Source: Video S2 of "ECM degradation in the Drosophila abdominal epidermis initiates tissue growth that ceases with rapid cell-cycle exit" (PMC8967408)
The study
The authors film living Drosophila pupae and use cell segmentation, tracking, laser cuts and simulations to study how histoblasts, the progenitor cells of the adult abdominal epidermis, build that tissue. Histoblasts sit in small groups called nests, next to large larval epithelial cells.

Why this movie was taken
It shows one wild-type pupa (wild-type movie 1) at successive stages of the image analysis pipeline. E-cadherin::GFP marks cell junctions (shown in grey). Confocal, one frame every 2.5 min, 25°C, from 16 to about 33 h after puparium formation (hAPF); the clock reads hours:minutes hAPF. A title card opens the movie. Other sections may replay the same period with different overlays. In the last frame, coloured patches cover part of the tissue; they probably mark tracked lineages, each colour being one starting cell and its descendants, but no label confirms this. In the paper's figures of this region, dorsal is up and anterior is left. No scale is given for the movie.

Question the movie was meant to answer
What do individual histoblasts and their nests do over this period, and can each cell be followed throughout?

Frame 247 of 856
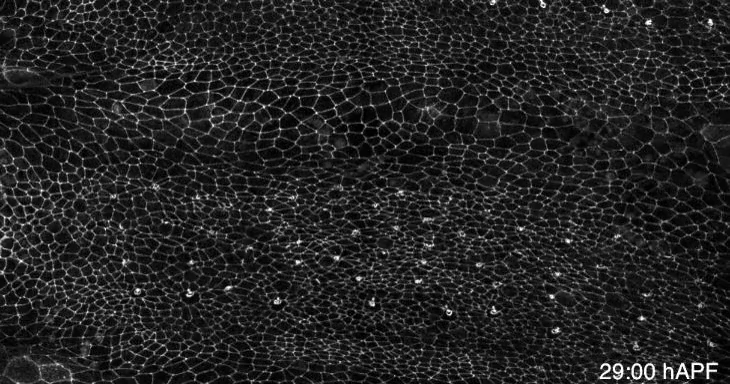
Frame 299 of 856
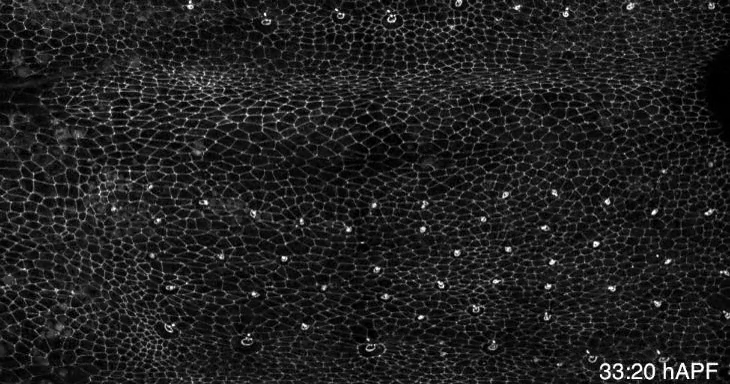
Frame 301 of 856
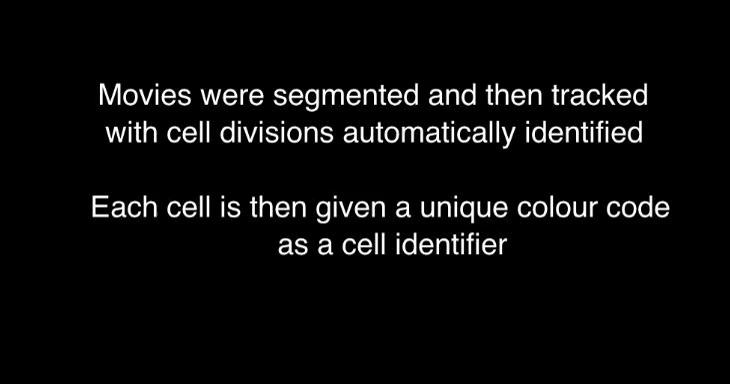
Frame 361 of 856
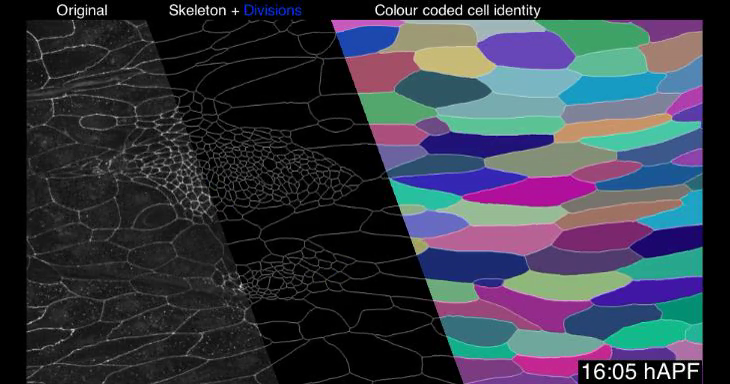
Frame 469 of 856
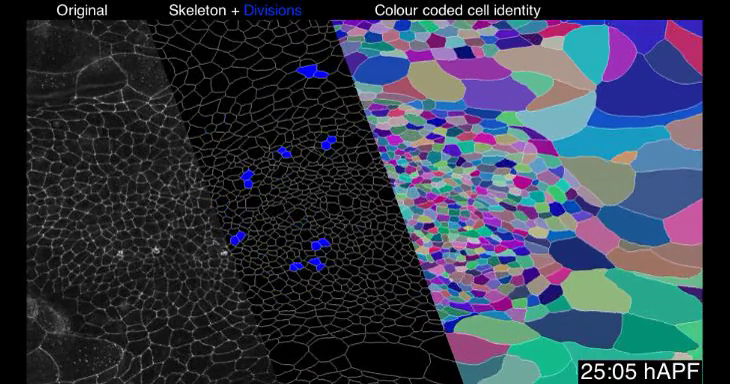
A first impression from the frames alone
A sharp cell-size border forms inside the anterior nest and later roughly matches the anterior limit of bristle foci. By 24:50-26:50 broad anterior apices meet small, dorsoventrally flattened ones across a nearly straight line (frames 196, 220, 489). The line persists at 28:45-29:00 (245, 247, 513). It lies posterior to the nest's own anterior margin: in the lineage view (781) coloured families occupy both sides, with large strip-like families anteriorly and small compact ones centrally. It is therefore not the line of fusion with the neighbouring segment. Later the bright foci stay posterior to the broad zone (269-299). Earlier work subdivides the anterior compartment into bare and bristle-bearing bands, so apical size or division behaviour might mark this pattern hours before the bristles show it. Stretch during closure of the larval strip could instead enlarge anterior cells. The match with bristles is approximate, by eye.

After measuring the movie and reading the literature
Broad-cell band ahead of the bristle field
In two fly pupae, skin cells at the front of a growing abdominal segment become about twice as large as those behind; in the one pupa studied in detail the change spans several cell rows, belongs to a rim of large cells around the nests, and fades by 33 hours.

The cause could not be tested: no movie cuts the larval strip or marks anterior subdomains. What follows is description plus inference.

Adult precursor cells (histoblasts) replace the larval skin of the fly abdomen. The first reader saw a sharp line inside the anterior nest, broad cells in front and small cells behind, with bristles later only behind it.

The size difference is real. Measured from the nest's own tracked margin, fitted apical area falls from about 205 to 64 square pixels at 26:40, 167 to 72 at 29:00 and 160 to 75 at 30:50. The midpoint sits 54-68 pixels inside the nest, about eight rows, so it is not the seam with the next segment. A broad front band appears in 2 of 2 expanding pupae with readable cells.

Sharpness was not established. Pooled widths are 45-80 pixels; column medians span two to nine rows, some columns fit a near-step, and my sharp control was unstable. A dark flattened row, perhaps a groove, lies along the line. By 33:20 the ratio is 1.3, although it is still 2.1 at 30:50, after fusion.

Broad cells are not peculiar to the front. In this pupa they form a rim facing larval cells. The source paper says so, maps it in Figure 1E and suggests larval-cell forces. Its 31 h heatmap already contains the reader's band.

The bristle link is approximate. In 4 of 4 wild types, this pupa included, labelled precursors are missing from about the front third of the tracked nest. In this pupa they begin at 0.35 of its width, behind the size midpoint at 0.24. Known hairless anterior territory makes a bare zone expected. Families straddle the line without a dip.

One measurement goes beyond the text I read, in one pupa. Front-quarter families start with similar territory, cover about twice that of others by 21:00 and roughly two to three times by 29:00; yet by 33:20 the frontmost eighth is no larger, and colour-based family detection drifts between frames. Identity, arrest timing and space from departing larval cells cannot be separated here.

I infer that larval-cell contact or clearance enlarges the rim, and that its front arc overlies bristle-free territory (60%); the band's depth and survival after fusion count against contact alone. Early patterning of size remains possible (20%). Fig S1 and Figs 2-5 and 7 were not viewed as images. Since the core observation is already plotted, I score it low.

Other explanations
1. Early anterior-compartment identity sets apical size and family growth (about 20%). For: front without labelled SOPs in 4 of 4 wild types; front-quarter families about twice the territory of those behind by 21:00 (1 pupa). Against: a similar rim at posterior and dorsal edges; fading to 1.3-fold; no dip in straddling families; SOPs start behind the size midpoint; frontmost families not larger at 33:20. Needed and not possible here: an identity reporter.
2. Different arrest timing (about 12%). For: at 26:45 the zone just behind the front edge has few arrested cells while the bristle zone has many in WT1-3; WT4 is less clear. Against: fewer divisions behind would by itself leave larger, not smaller, cells there; the front edge itself has arrested cells (0.33 and 0.30 of the first two tenths in WT1); cycle time is nearly independent of apical area in Figs 6C and S6B. Needed: division counts per lineage from the authors' tracks.
3. Groove or projection artefact as sole cause (about 8%). For: a dark blurred flattened row marks the line. Against: outlines on both sides differ clearly in size and the authors' heatmap agrees. Needed: the z-stack.

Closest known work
Nearest: PMC8967408 (source, opened). Same pupa, same band, stated as peripheral enlargement and mapped, with the LEC explanation. Left over: the numbers for position, width and fading, the approximate relation to the bristle field, and the family-territory difference, all but the SOP count from one pupa.
PMC3314956 (opened, passages): LEC shape change, migration and delamination, and one row of late-delaminating LECs between neighbouring segments' histoblasts. Same setting; passages seen do not measure histoblast apical size.
PMC9554717 (opened, passages): hairless a1 and a2 behind it; graded Dachsous; special Dachs polarity in about two anteriormost rows. Supports AP subdivision; no apical-size band in passages seen.
PMC10264100, PMC2672598, PMC2409322: abstract openings only. From memory, not opened and not a test: Kopp and colleagues on anterior subdivisions; Bischoff and Cseresnyes 2009 on histoblast lineages.

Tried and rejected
- Sharp border: column-wise fits scattered from the 2.2-px floor to >100 px; the nest-margin control was unstable. No verdict at single-row resolution.
- Cell size in mmc9: segmentation under the overlay failed twice, with area rising again inside the SOP zone in some panels. Not used for or against.
- Bright-spot detection for bristles picked up debris and edge junctions; the authors' SOP labels were used instead.
- Family counts from colours: 381 fragments and 87-143 families depending on frame, so indicative only.
- A step in family shape: DV/AP spread looked stepped at 33:20 in a check but declined gradually by eighths at 27:00-29:00, so dropped.

